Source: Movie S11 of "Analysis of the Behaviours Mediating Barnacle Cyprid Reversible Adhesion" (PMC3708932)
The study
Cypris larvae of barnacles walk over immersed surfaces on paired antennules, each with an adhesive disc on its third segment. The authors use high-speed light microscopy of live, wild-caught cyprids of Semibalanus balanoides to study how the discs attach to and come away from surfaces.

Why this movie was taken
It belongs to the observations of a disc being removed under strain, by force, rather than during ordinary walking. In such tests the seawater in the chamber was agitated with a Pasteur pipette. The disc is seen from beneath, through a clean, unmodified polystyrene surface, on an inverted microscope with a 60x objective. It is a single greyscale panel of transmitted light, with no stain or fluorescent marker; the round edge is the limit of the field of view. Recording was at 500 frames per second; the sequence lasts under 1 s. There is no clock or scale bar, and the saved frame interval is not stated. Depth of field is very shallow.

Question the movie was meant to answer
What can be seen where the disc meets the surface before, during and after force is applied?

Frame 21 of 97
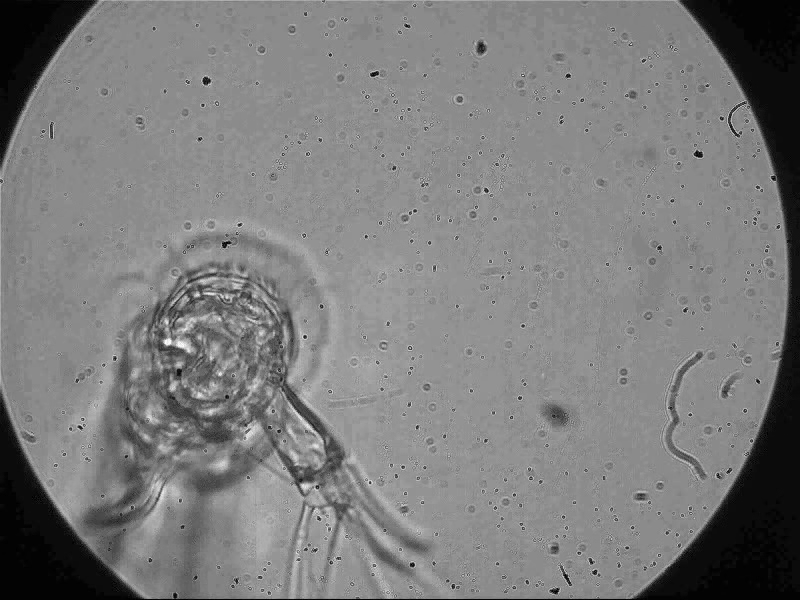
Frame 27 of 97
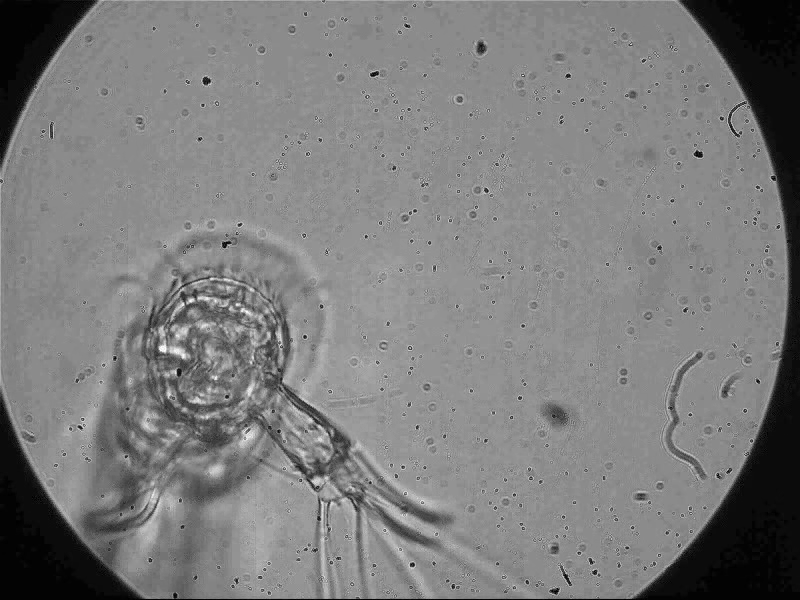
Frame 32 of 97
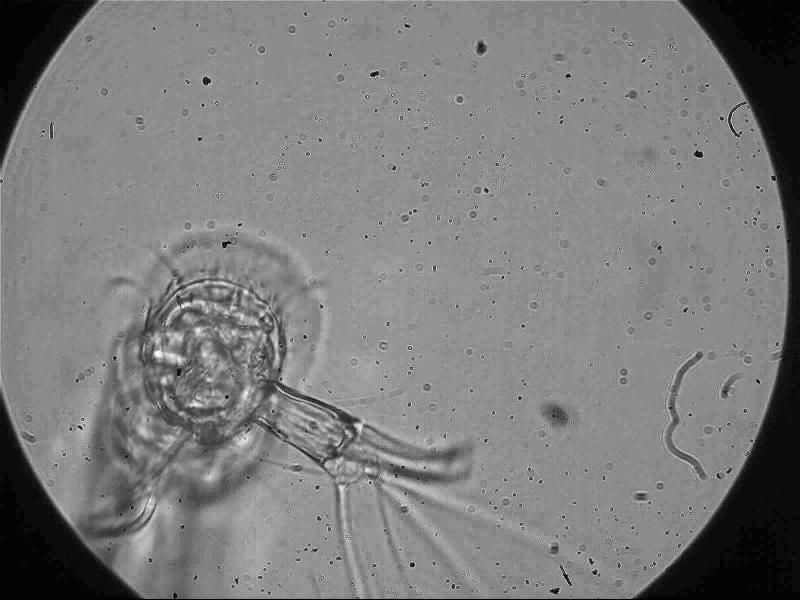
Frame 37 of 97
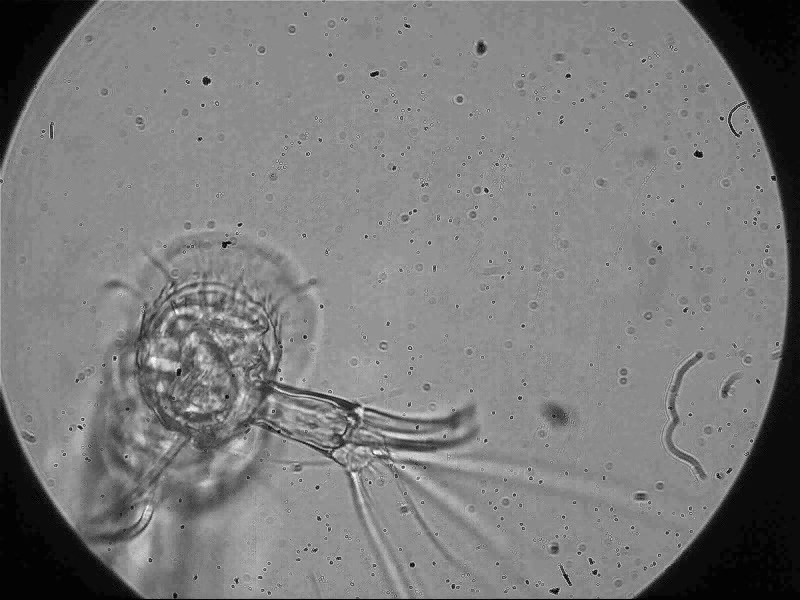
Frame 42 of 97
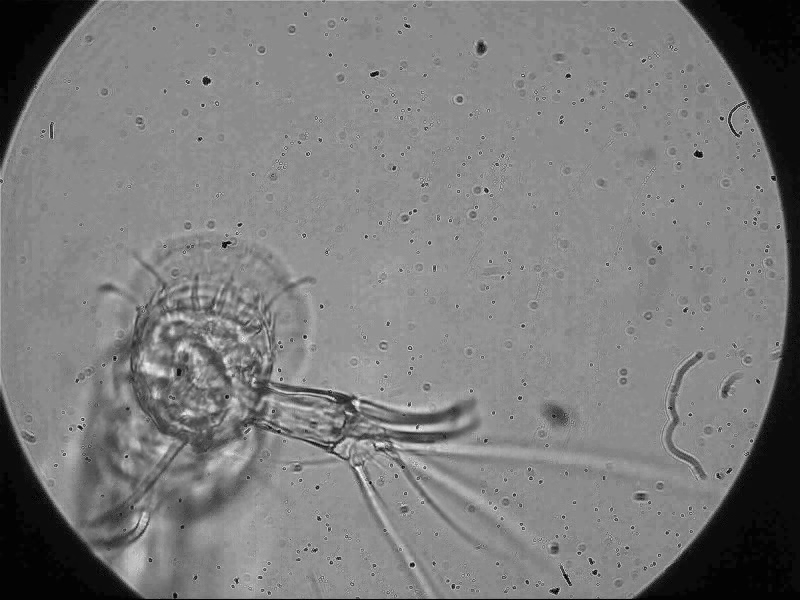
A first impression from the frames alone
The disc passes through successive optical levels before the jerk, so lifting or tilting may start well before apparent release. Seen: the in-focus structure changes in order. A broad folded wall (to about frame 14) gives way to a clean ring fringed with projections (20-33), then a row of projections (39-47), then a fine stipple inside a border (50-55). The walls of the fourth segment stay fairly sharp from about frame 25 to 53, which argues against simple refocusing of the microscope. Established: depth of field is very shallow and the sole carries dense villi. Inference: the sole is rising or tilting toward the focal plane, so the contact may be peeling progressively over tens of frames and the jerk at 53-55 would be only its last step. Cuticle compression, or pivoting of the fourth segment within the focal plane, could mislead.

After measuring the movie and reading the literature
Barnacle foot is dragged before it lets go
In one filmed event, a barnacle larva's sticky foot was pulled sideways by roughly 7 micrometres over some 35 frames, with one edge nearly still and different depths coming into focus in turn, before it jumped free; how much contact was lost before the jump was not measured.

What could not be tested comes first. This movie has no contact signal, no second focal plane and no proven mark on the plastic. Loss of contact, and lift itself, are therefore inferred. Everything below rests on one event.

The first reader saw different depths of the disc come into focus in turn before the jerk. That sequence is real: folded wall, ring, projections, stipple, then a change within one frame at 53-54. No sharpness measure confirms the last step, because the far-field box was confounded by the moving ring.

Tracking adds a sideways pull. The inner disc is almost still for 10 frames, then moves about 39 px, roughly 7 um, down and left by frame 52, and reverses at 53-54. By kymograph, the right border moves in about 40 px from frame 17 to 53 while the top border scarcely moves. A change of focus alone should not do that.

Could the operator have refocused? Background specks cannot tell, being mostly dust in the optics. The fourth segment stays sharp for most of frames 25-53, although it swings and its sharpness dips at 31. A static streak keeps its contrast to frame 31, but is hidden through 32-55, is weaker after release, and shows partial correlation with three other movies. It is not a secure marker. The jump drives the focus series further the same way, which suggests lift or tilt, but refocusing stays possible.

The reversal at 53-54 suggests that the disc was still held and strained until then. The drag is close to the 30% displacement the authors give before peeling begins. Stretched villi could uncover the sole with contact intact; the right border could be peeling, sliding or velum folding. So "loading begins well before release" is well supported, "the disc lifts or tilts" is a little more likely than not, and "contact peels over tens of frames" is undecided.

Elsewhere, the depth sequence is absent in 2 of 2 other views from beneath. Gradual peeling appears in 2 of 5 movies opened, both side views of ordinary steps, and the paper reports it. For S11 the paper reports only putative microbubbles. By landmarks, Fig. 4A ("attached normally") matches frame 54 and 4B frames 52-53, so the figure does not appear to show a rest state. Stipple coming into view is a plain, untested alternative to bubbles.

Searches found no depth-resolved study of cyprid detachment. The result is one more instance of known shear before release. Interference reflection with two focal planes would decide it.

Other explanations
1. Refocusing by the operator (cyprids were followed manually). For: no proven marker on the plastic; 730 of 767 specks have a match in at least one other movie (chance matches not measured), so they are mostly optics dust; streak gain is lower after release; the streak template correlates 0.33-0.38 with S2, S5 and S9 against -0.06 to 0.13 at four null positions, so it may be optics dust too. Against: one-sided edge motion, and the fourth segment stays sharp for most of 25-53. About 20% as main cause of the level change.
2. Shear alone: villi stretch, the wall slides off the sole and uncovers it, contact stays full until 53. For: top margin fixed, recoil, S4 behaves so. Against: right border moves inward and by eye becomes crisper. About 25%.
3. Disc slides left while attached. For: right border and left setae both move left. Against: top border static. About 10-15%, could add to any other.
4. Fourth segment pivots within the focal plane: it does swing widely, so its sharpness is weak evidence against refocusing.
5. Unspreading or folding of the velum, which the paper describes as spontaneous: may explain the right border; about 20%, overlapping the others.

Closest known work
PMC3708932 (opened; source and nearest): reports shear of about 30% before peeling, progressive peeling and jerky release. Left as new: only that S11, a forced removal, also shows a drag with a one-sided border retreat and depth sequence before its jump.
PMC5046945 (opened in passages): stick-insect pads often slide before and during peeling, with contact area filmed at high speed; differs in animal, air, and measured force and contact.
PMC5361150 (opened in passages): stalked-barnacle adhesive glands; no detachment dynamics in those passages.
PMC3973371 (listing only): contact of insect pad hairs under load by reflected light.
Five searches, open literature only, gave no depth-resolved cyprid detachment.

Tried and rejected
Specks as focus markers: mostly optics dust. Speck chance-match null: script crashed, not rerun. Streak as a marker on the plastic: demoted, because it is hidden in 32-55, weaker after release, and partly correlated with other movies. Background difference as a clock for the water flow: rises from about frame 47, but setae enter or approach its box, so onset of force is unknown. Far-field sharpness: confounded by the moving ring, does not support stipple sharpening. Automatic border position: jumped between edges, replaced by reading kymographs. S8: refused.

